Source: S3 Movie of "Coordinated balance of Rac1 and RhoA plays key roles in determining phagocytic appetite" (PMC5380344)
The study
The authors use FRET biosensors to follow the GTPases Rac1 and RhoA in living phagocytes as they meet and take up apoptotic cells. The phagocytes are L/Stab-2 cells: L cells stably expressing stabilin-2, a receptor for phosphatidylserine, the "eat-me" lipid exposed on dying cells.

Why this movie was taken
It is the RhoA recording with apoptotic targets; companion movies show Rac1, and fresh thymocytes as control. The cells carry a membrane-attached RhoA probe (Raichu-RhoA/K-Ras-CT). Excess mouse thymocytes, made apoptotic with dexamethasone, are added; they do not carry the probe. Single panel, pseudo-colour FRET/CFP ratio in intensity-modulated display: hue runs from blue (low ratio, less active RhoA) to red (high ratio, more active RhoA), and brightness follows probe signal. Widefield microscope, one image every 30 s; many file frames are repeats. No clock or scale bar is visible in the frames supplied, and the moment of thymocyte addition is not marked in them.

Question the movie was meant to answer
Does RhoA activity in the phagocyte change after apoptotic cells are added, and if so when and where in the cell?

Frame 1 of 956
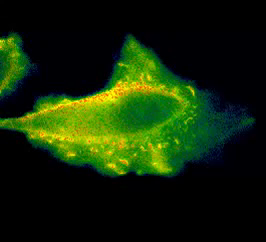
The main subject is a phagocyte in what looks like its resting state: a well-spread L/Stab-2 fibroblast with moderate, uneven RhoA activity and no recognisable target on it. The unlabelled thymocytes would show only by shadowing or indenting it, so their absence cannot be proven.

Exchange factors load RhoA with GTP and GAPs switch it off. Active RhoA drives ROCK, myosin II contraction and formin-built actin. The probe's K-Ras tail holds it on membranes, where its FRET/CFP ratio reports the local GEF-GAP balance. When stabilin-2 binds phosphatidylserine on a dying cell, Rac1 is expected to build the actin cup. In other phagocytes, RhoA often opposes uptake of apoptotic cells, so it could fall, or rise locally for contraction or later steps.

The cell is polarised, with a narrow tail at one end and a thin, faint lamella at the other. The ratio is highest along the flanks of the cell body beside the nucleus and in small patches near one margin, probably membrane folds, ruffles or vesicles. It is lower over the nucleus and most thin edges, although the lamella's weak signal makes its ratio less certain. This pattern is the baseline, and one frame cannot show whether it is steady.

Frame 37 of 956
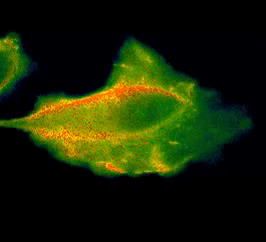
The phagocyte's RhoA balance is probably shifting toward the GTP-bound state, with GEF activity gaining on GAP activity over nearly the whole membrane. The FRET/CFP ratio climbs from the first images onward without a sudden jump, by a similar amount along the flanks, at the tail base, over the nucleus and in the lamella. The flanks, tail base and one patch at the ruffled margin therefore remain the most active zones, and the nuclear region and lamella the least. The first frame was not a steady baseline.

The rise preserves the existing pattern and no cup or target-shaped indentation appears, so nothing ties it to an apoptotic cell. Slow recovery from handling, or a response to unseen targets, could explain it. The neighbouring cell shifts upward too, though less, so a shared cause, including unequal bleaching of donor and acceptor, may contribute. A RhoA companion recording with fresh thymocytes also opens with such a rise, which argues against a response specific to apoptotic cells.

Small folds or vesicles ahead of the nucleus fade as the membrane remodels, while the lamella's edge reshapes. The cell stays spread, so any added RhoA activity has not produced overt contraction.

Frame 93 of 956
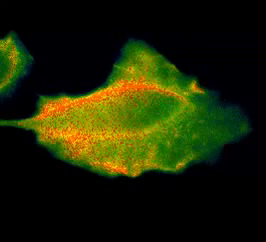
The phagocyte goes on loading RhoA over most of its membrane, more slowly than before, and the most active zones at its rear widen. The FRET/CFP ratio rises gradually on both sides of the tail base, where the narrow flank bands broaden into wide zones. The lamella and the region over the nucleus rise by a similar amount but remain the least active, so the front-to-back difference is kept rather than clearly sharpened. A broad shift of this kind leaves a shared cause such as bleaching or handling open.

The membrane beside the tail base draws forward slightly, making the body end more abruptly at the tail. This is the first hint of contraction, and fits RhoA driving ROCK and myosin II at the rear, as in other migrating fibroblasts, although myosin is not seen here.

At the margins, a fold at the shoulder beside the lamella sharpens into a small, high-ratio projection, and the RhoA-rich patch on the opposite ruffled edge lengthens. These are probably ruffles; in other fibroblasts RhoA is active in ruffles and protrusions as well as in retracting tails (PMC4766498). An unseen thymocyte touching the shoulder is possible, but no cup or rounded indentation forms, so ordinary edge remodelling explains this interval as well as a response to targets.

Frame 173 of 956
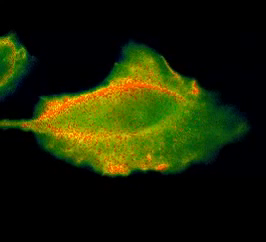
The phagocyte's RhoA activity is now being redistributed rather than rising everywhere. On one side of the tail base, the broad high-ratio zone gradually narrows to a band along the cell body, leaving thin membrane beside it at low ratio, and the cell body behind the nucleus also eases. The opposite flank stays high. GAPs, or loss of GEF activity, probably prevail locally. Opposite changes within one cell make uniform bleaching a weaker explanation.

RhoA activity persists in remodelling edges: the long marginal patch gathers into a compact focus, and smaller foci appear ahead of it late in the interval. Beside the shoulder, the side lobe's edge draws inward and thickens into a thin rim, while the shoulder projection turns upright and gains ratio. This fits ruffling with local retraction, although an unseen thymocyte pressing there could produce the same curve.

On the neighbouring cell, a thin arc at the edge folds inward and closes into a small ring by the end. It may be a macropinosome, a curled ruffle or an early cup, but it is far smaller than a whole thymocyte should be, and internalisation is not shown.

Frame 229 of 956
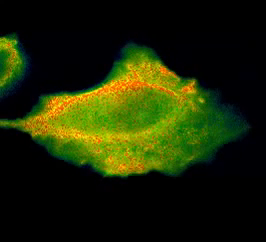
The phagocyte is moving active RhoA from its central body toward the rear and the marginal folds. The cell body behind the nucleus and the flank opposite the side lobe lose FRET/CFP ratio, while the region over the nucleus holds and the body-tail junction, proximal tail and shoulder gain. The junction widens, and moderately to highly active RhoA now spans it instead of being confined to the two flanks. As RhoA-ROCK-myosin contraction often drives tail retraction in fibroblasts, tail material may be drawing into the body, but membrane spreading back along the tail would look similar. The tail remains attached, and the abrupt body end noted earlier is now tapered.

RhoA activity elsewhere is shifting between membrane folds. The side lobe's thin rim breaks into foci that merge into a broader high-ratio patch, the shoulder projection widens and folds, and a small bright spot appears ahead of it late on. Foci on the opposite margin meanwhile fade or spread out. Ruffle folding, perhaps with vesicle formation, fits best. Target contact at the shoulder remains possible, but no cup forms.

The neighbour's ring briefly becomes two small loops, then disappears as its edge reshapes, favouring a transient ruffle or macropinosome without excluding uptake.

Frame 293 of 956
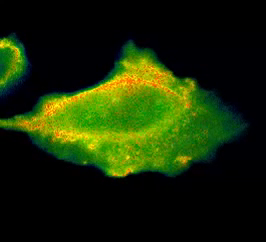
The phagocyte's RhoA balance is tipping toward the GDP-bound state over much of its membrane, probably because GAP activity now outweighs GEF activity there. The FRET/CFP ratio falls step by step from the start of the interval along both flanks, in the cell body and most at the shoulder projection; the side lobe falls less and the lamella barely changes. The neighbour also falls, so a shared cause such as medium or focus is possible. This reversal argues against simple one-way bleaching as the main driver of the earlier rise.

RhoA activity persists in smaller domains. The shoulder projection loses its high ratio and becomes frilled, while a focus develops at the front end of the nuclear flank band. On the opposite margin, the broad patch shrinks to the rim and a compact fold forms nearer the lamella late on.

The proximal tail thickens and active RhoA extends into it, so the rear is not simply contracting; membrane may be spreading tailward. No cup or rounded indentation ties these changes to a thymocyte.

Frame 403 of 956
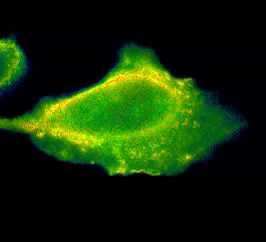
The phagocyte's RhoA continues to shift toward the GDP-bound state, gradually and over most of its membrane. The FRET/CFP ratio falls along both nuclear flanks, at the tail base and in the side lobe, which is left smooth and low, so its earlier RhoA-rich folds have probably flattened. The side lobe also shortens by about a quarter, mainly because the edge of the thick cell body, marked by the flank band, advances into its base. The neighbour's ratio falls too, so a shared cause such as medium, focus or probe drift remains as plausible as GAP activity triggered by targets.

At the shoulder, the frilled projection curls into a small ring by mid-interval, then collapses within about two minutes into a flat, RhoA-rich rim. Its rim shows only moderate RhoA activity while open. This is the best candidate yet for a cup, but its brief life also fits a circular ruffle or macropinosome; in other fibroblasts RhoA rises after macropinosome closure (PMC4179697). No engulfed body follows. High-ratio puncta gather nearby, ahead of the nucleus, late on; they may be vesicles, but their origin is unseen.

On the opposite margin, RhoA activity peaks in a compact focus early, then spreads along the edge as a thin rim.

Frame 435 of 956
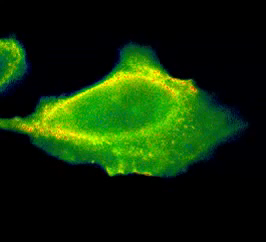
The phagocyte's overall RhoA activity is still drifting down, with no real pause in the broad fall. The FRET/CFP ratio slips a little further over the nucleus, cell body, lamella and side lobe, and in the neighbour, suggesting that GAP activity still slightly outweighs GEF activity or that both cells share another cause.

Against this trend, active RhoA gathers locally at the shoulder. Its flat rim extends toward the lamella and turns a corner, where a compact high-ratio focus appears by mid-interval and persists. Local GEF activity is probably driving contraction or edge folding here, though stacked membrane could add to the signal. The earlier ring does not reopen and no engulfed body appears, so a collapsed ruffle still fits better than a cup.

The puncta ahead of the nucleus briefly line up in curved rows, then mostly fade, as expected of short-lived folds or vesicles. At the tail base, scattered RhoA-rich foci merge into a smoother, narrower flank band, while the tail stays attached with no clear retraction.

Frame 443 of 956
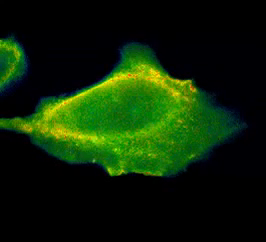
The phagocyte shows no convincing cell-wide change in RhoA activity. The probe signal dims in a single step over most of the cell and in the neighbour, but the FRET/CFP ratio stays similar over the nucleus, flanks and lamella. A shift in focus or illumination therefore explains this better than GAPs switching RhoA off, since shutting RhoA off would lower the ratio. A disturbance of the medium could also shift focus, but nothing here shows that thymocytes were added.

Local membrane remodelling continues. At the shoulder, the RhoA-rich corner keeps its compact focus, while the high ratio along the adjoining rim weakens and the front end of the nuclear flank band becomes patchier. Contractile signalling is probably confined to the folded corner. On the opposite margin, the RhoA-rich rim reaches slightly farther toward the lamella, and a small streak appears beyond it, probably a new fold. No cup or engulfed body forms, and the tail stays attached.

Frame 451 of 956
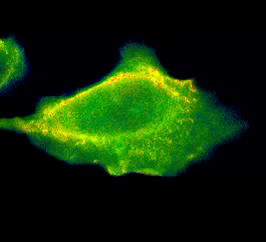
The phagocyte's overall RhoA balance is holding steady. The probe signal recovers in a single step over the cell and brightens in parts of the neighbour, while the FRET/CFP ratio over the nucleus and lamella barely shifts. This quick reversal supports the earlier reading that the dimming came from focus or illumination rather than GAPs switching RhoA off. It also means that small local changes across this step should be read cautiously, since refocusing alters how stacked membrane is sampled.

The shoulder corner remains RhoA-rich, and short curved rows of high-ratio membrane reappear just behind and below it, ahead of the nucleus. These are probably folds or vesicles in the same active region, which makes continued ruffling likely. On the opposite margin, the rim's ratio falls somewhat, so contractile signalling may be easing there, while the small streak beyond it persists. The cell stays spread with its tail attached, and no cup or engulfed body links these changes to a thymocyte.

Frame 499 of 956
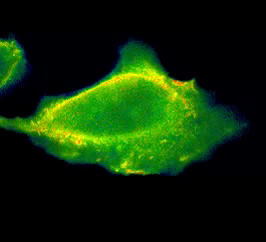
The phagocyte is shifting active RhoA along its shoulder edge while its cell-wide balance drifts only slightly lower. The compact focus at the shoulder corner gradually fades, and high FRET/CFP ratio concentrates on the adjoining rim, which bows inward between the corner and the cell body. Such an arc fits RhoA-ROCK-myosin tension pulling on an edge held at both ends, though adhesions and myosin are not seen. An unseen thymocyte pressing there could also indent the rim, so this site deserves watching, but no cup closes and no engulfed body appears.

On the opposite margin, the rim breaks into foci that later join into a short RhoA-rich strip as the small lobe beside it draws inward, suggesting local contraction or folding. The ratio in the proximal tail eases while a focus strengthens on the nearby flank, so RhoA activity is not simply spreading tailward. The thin part of the side lobe loses ratio while its tip reaches out very slightly, which is compatible with weak protrusion where RhoA is less active.

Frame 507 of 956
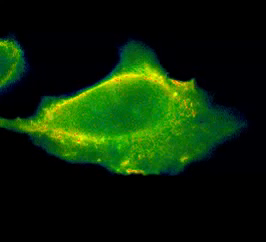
The phagocyte's RhoA balance shows no convincing cell-wide change. The probe signal drops in one step over the cell body and in the neighbour, while the FRET/CFP ratio over the nucleus and lamella stays similar. This resembles the earlier reversible dimming, so focus or illumination again explains it better than GAPs switching RhoA off.

The shoulder rim stays RhoA-rich and bowed inward between corner and cell body, so whatever holds that curve persists, whether edge tension or an unseen thymocyte. It has not deepened into a cup.

Just behind it, ahead of the nucleus, the line of high-ratio membrane gives way to a looser cluster of puncta and short curved rows, while the adjoining front end of the flank band weakens. Folds or vesicles are probably rearranging there, though a focal shift could also reveal different membrane. On the opposite margin, the RhoA-rich strip and nearby foci persist, the tail remains attached, and no engulfed body appears.

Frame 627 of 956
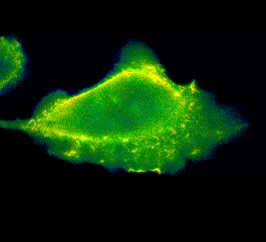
The phagocyte is relaxing RhoA activity at its shoulder rim and concentrating it in the corner. The rim's high FRET/CFP ratio fades gradually from early in the interval, while the corner narrows into a small RhoA-rich spike, probably folded membrane or an anchored point left as the edge withdraws. The inward curve outlasts the rim's high ratio, so strong local RhoA activity is not needed to hold it. It still does not close into a cup, and no engulfed body appears. Over the cell as a whole, the ratio drifts slightly lower while the neighbour's hardly changes, so the broad fall is slowing toward a floor.

The rear changes too. The tail thins and its ratio eases, while low-ratio membrane beside its base swells into a rounded lobe, consistent with protrusion where contractile signalling is weak. On the opposite margin, a RhoA-rich streak near the tail forms, then shortens into a focus, and the edge strip becomes a thin scalloped rim as a notch deepens toward the lamella.

Puncta ahead of and beside the nucleus sharpen at the end, probably vesicles or folds, though the signal brightens then and refocusing may contribute.

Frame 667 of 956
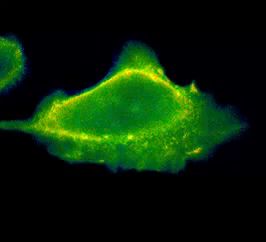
The phagocyte is withdrawing active RhoA from most of its marginal folds and keeping it around the thick cell body, with little ratio change over the nucleus. On the opposite margin, the scalloped rim loses its high FRET/CFP ratio in stages, and the focus near the tail spreads out and fades. These folds have probably flattened as local GEF activity fell. The exception is beside the notch toward the lamella, where a diffuse patch gradually condenses into a RhoA-rich streak, probably a new fold or contracting edge.

Puncta ahead of and beside the nucleus become finer and sparser, while the flank bands join more continuously around the front of the cell body. The vesicles or folds may be dispersing, although focus could blur some of them; the sharpening streak argues against focus loss alone.

The shoulder spike persists and broadens slightly at its base. A small curl at the side lobe's base late on is probably a ruffle; no cup or engulfed body is evident.

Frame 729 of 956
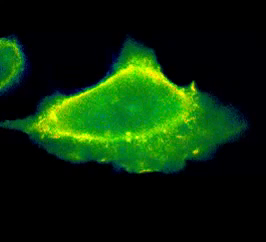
The phagocyte keeps active RhoA around its thick cell body while small RhoA-rich sites turn over at its edges, with no convincing cell-wide shift. The signal brightens at the final step, so new puncta at the front of the cell body may partly reflect refocusing.

The side lobe gradually narrows from a rounded tip to an angular one, and moderately high FRET/CFP ratio spreads into its base while the tip stays low. RhoA-driven contraction at the base could be drawing the lobe in, though loss of Rac-driven protrusion would look similar. The curl at its base sharpens into a point, then flattens, which favours a transient ruffle over a cup.

On the opposite margin, the streak beside the notch shortens to a compact focus, while a new RhoA-rich strip forms at the outer edge from mid-interval, probably a fold.

The tail base becomes patchier and the tail tapers outward, perhaps as material draws into the body, but it stays attached. No engulfed body appears.

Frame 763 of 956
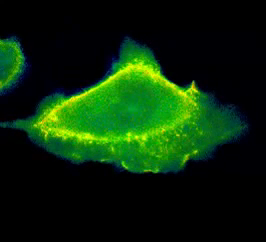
The phagocyte is building RhoA-rich rims around the small lobe on the margin opposite the shoulder, while activity over the nucleus and most of the lamella stays near steady. The compact focus beside the notch extends abruptly along the notch wall by mid-interval and then persists. The strip at the lobe's outer edge becomes wavier, and a short arc strengthens at its far corner toward the end. Local GEF activity is probably driving actomyosin contraction or folding at these concave edges, though stacked membrane could add to the signal. An unseen thymocyte in the notch could also shape its wall, but the notch neither deepens nor closes into a cup.

At the front of the cell body, the high-ratio puncta thin out early, leaving a smoother band, so those folds or vesicles were short-lived. The shoulder spike's base spreads and joins the flank band late on, making it look more like a membrane fold than an isolated spike. The tail stays attached, and no engulfed body appears.

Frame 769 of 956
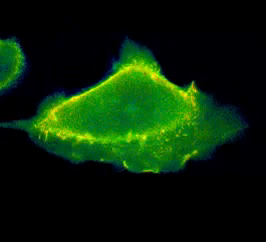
The phagocyte shows no convincing cell-wide change in RhoA activity. The probe signal drops in one step over the cell body and in the neighbour, while the FRET/CFP ratio over the nucleus stays similar or edges up slightly. GAPs switching RhoA off would lower the ratio, so focus or illumination again explains the dimming better.

Small RhoA-rich structures sharpen at the same step, so refocusing may contribute to them. From the shoulder spike, a narrow high-ratio line now runs back along the front of the cell body, supporting the view that the spike is the end of a membrane fold. A focus also strengthens on the flank beside the side lobe's base, perhaps local GEF activity or stacked membrane. Next to the tail base, short parallel streaks extend into the thin membrane, probably folds or tension lines.

On the opposite margin, the rims around the small lobe persist but look thinner, and the notch has not deepened. The tail stays attached, and no cup or engulfed body appears.

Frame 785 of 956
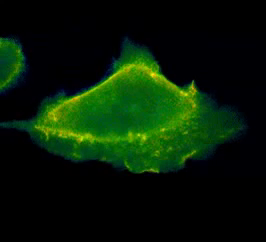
The phagocyte's cell-wide RhoA balance holds steady while its finest membrane folds turn over. The probe signal dims further in two steps, in the neighbour too, but the FRET/CFP ratio stays similar along the flanks and over the nucleus. That again fits focus or illumination better than GAPs switching RhoA off.

The RhoA-rich line running back from the shoulder spike weakens over the two dimming steps, leaving a diffuse patch on the front of the cell body, while the spike's base becomes more frilled. The line was therefore short-lived, probably a small fold, or was briefly in focus. The finest puncta nearby also thin out, leaving a few coarser ones, and the parallel streaks beside the tail base reduce to a single one, which bends into a hook, as a fold or loose tension line might.

On the opposite margin, RhoA activity persists along the lobe's outer strip and the notch wall, although the arc at the lobe's far corner weakens. A faint streak appears near the lamella's tip, perhaps a new ruffle. The tail stays attached, and no cup or engulfed body appears.

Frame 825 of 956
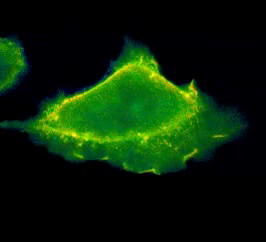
The phagocyte is forming new RhoA-rich folds at the side lobe's base while its cell-wide balance stays near steady, with little ratio change over the nucleus. Puncta on the lobe's shoulder-facing edge gradually join into a thin high-ratio line, which curls at the end as short spurs appear beside it. Renewed ruffling, perhaps with local GEF activity and contraction, fits best. The line begins before the signal brightens late in the interval, so refocusing alone does not explain it. An unseen thymocyte could shape this edge, but no closed cup or engulfed body appears.

The faint streak near the lamella's tip becomes a sharp RhoA-rich line, strengthening the case for a real fold, and two short streaks form on the opposite margin toward the tail. The notch wall stays RhoA-rich without deepening.

At the tail base, the hooked streak persists for about a minute while a small ring, much smaller than a thymocyte should be, opens on the nearby flank; both are lost by late in the interval, as expected of transient folds or vesicles. The tail stays attached.

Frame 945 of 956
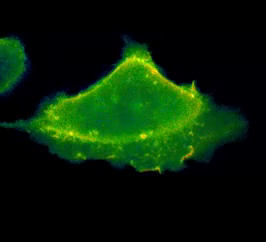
The phagocyte is easing RhoA activity at its rear and gathering its thick cell body toward the front and the side lobe. The FRET/CFP ratio softens at the tail base and on the flank between tail and side lobe, mostly late, but changes little over the nucleus. GAPs may be gaining locally, although the neighbour also falls, so a shared cause remains possible. The RhoA-rich band at the edge of the thick body advances into the side lobe's base and toward the lamella; contraction of the body or forward flow of its contents could do this.

The side lobe narrows gradually as the RhoA-rich line at its base rises into a small upright spike, then breaks up and flattens, so renewed ruffling there was brief. The lamella's streak shortens to a focus, then disappears by late in the interval, as expected of a collapsing fold. The strip at the outer edge of the small lobe opposite gains ratio and persists, probably local contraction or a stable fold.

On the flank opposite the side lobe, clustered foci condense into one compact, rounded spot, perhaps a vesicle or tight fold; it is far smaller than a whole thymocyte should be. The notch-wall streak persists and curls into a hook at the end, but no closed cup or engulfed body appears, so uptake remains undemonstrated.

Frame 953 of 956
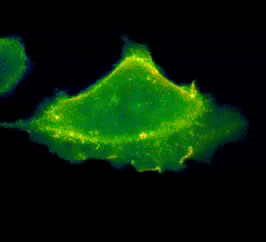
The phagocyte ends the recording with its overall RhoA balance close to steady, while small membrane folds keep turning over. This is effectively a single time step, and the FRET/CFP ratio over the nucleus, flanks and lamella barely changes.

The streak at the notch wall keeps its curled end with only a slight change of bend and a slightly lower ratio. It neither closes nor encloses anything, so a bending fold still fits better than a cup. On the flank opposite the side lobe, the compact RhoA-rich spot stays in place, so it is not a momentary fold, though vesicle and stable fold remain indistinguishable.

At the tail base, one focus gains ratio while the foci along the margin near the tail blur together, so the easing at the rear is not uniform. Local GEF activity could explain the focus, but so could a slight focus change.

The cell stays spread with its tail attached, and no engulfed body is evident. RhoA clearly fluctuates locally here, but these frames cannot tie those fluctuations to apoptotic cells.

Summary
RhoA, when loaded with GTP, drives actomyosin contraction; exchange factors switch it on and GAPs switch it off, and the probe's FRET/CFP ratio reports their balance at membranes. Each 30 s image fills about eight file frames, so 16 frames are about a minute and the recording lasts about an hour.

The phagocyte began with RhoA activity in patchy flank bands and marginal folds (1). The ratio rose over nearly the whole cell for about six minutes (1-93), stayed on a plateau while being redistributed between tail base, side lobe and other folds (93-229), then fell gradually. The fall was fastest between 229 and 403 and slowed to a floor by about 627 (roughly 39 minutes), below the starting level. Meanwhile small sites turned over: a bowed shoulder rim (435-627), the notch wall (from 667) and the side-lobe base (801-905). The thick cell body, edged by a RhoA-rich band, widened into the side lobe and later advanced toward the lamella; the tail thinned. The spread outline shrank only slightly and the cell never detached or rounded up.

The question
The movie answers this partly. RhoA activity changes in time and place: a transient, nearly cell-wide rise and fall, with local fluctuations at the shoulder, notch and cell-body rim. It does not show that apoptotic cells caused this. Thymocytes are unlabelled, their addition is unmarked, and no convincing cup or engulfed body appears. The best candidates, the shoulder ring (349-373) and inward-bowed rim (499), also fit ruffling and edge tension. In the companion RhoA movie with red-cell targets, a true cup is a broad, strongly active ring lasting about ten minutes, unlike anything here. The neighbour follows a similar rise and fall, and the fresh-thymocyte RhoA movie also rises over about ten minutes and then declines. The broad transient is therefore not specific to apoptotic targets; handling, illumination or probe drift could contribute. Colour scales differ between movies and each shows one or two cells, so amplitudes cannot be compared. Marked addition, labelled targets and many cells are needed.

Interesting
1. RhoA-rich flank bands join into a rim around a thick cell body that widens as the overall ratio falls (229, 499, 763, 945). This could be a contractile cortical belt, or simply steep, stacked membrane at the body's edge. The rearrangement is clear; its function is a guess. Test with confocal imaging of the probe alongside myosin II, with ROCK inhibition and a RhoA-insensitive control probe.

2. The shoulder rim bows inward while RhoA-rich (499), and the curve outlasts the high ratio (627). RhoA may help to form the arc while adhesions or existing actin cables maintain it. Moderate confidence in the sequence, low in the mechanism. Test by imaging paxillin and F-actin, and by laser-cutting the rim or inactivating RhoA locally.

3. The broad RhoA transient is shared by the neighbour and resembles the fresh-thymocyte recording, whereas in the companion Rac1 movie with apoptotic targets the early rise is largely sustained. Cell addition itself might transiently raise RhoA, with Rac1 persisting only if targets are recognised. Low confidence, because single cells and separate colour scales are compared. Test by measuring many cells with medium change alone, fresh and apoptotic thymocytes, and an inactive probe.

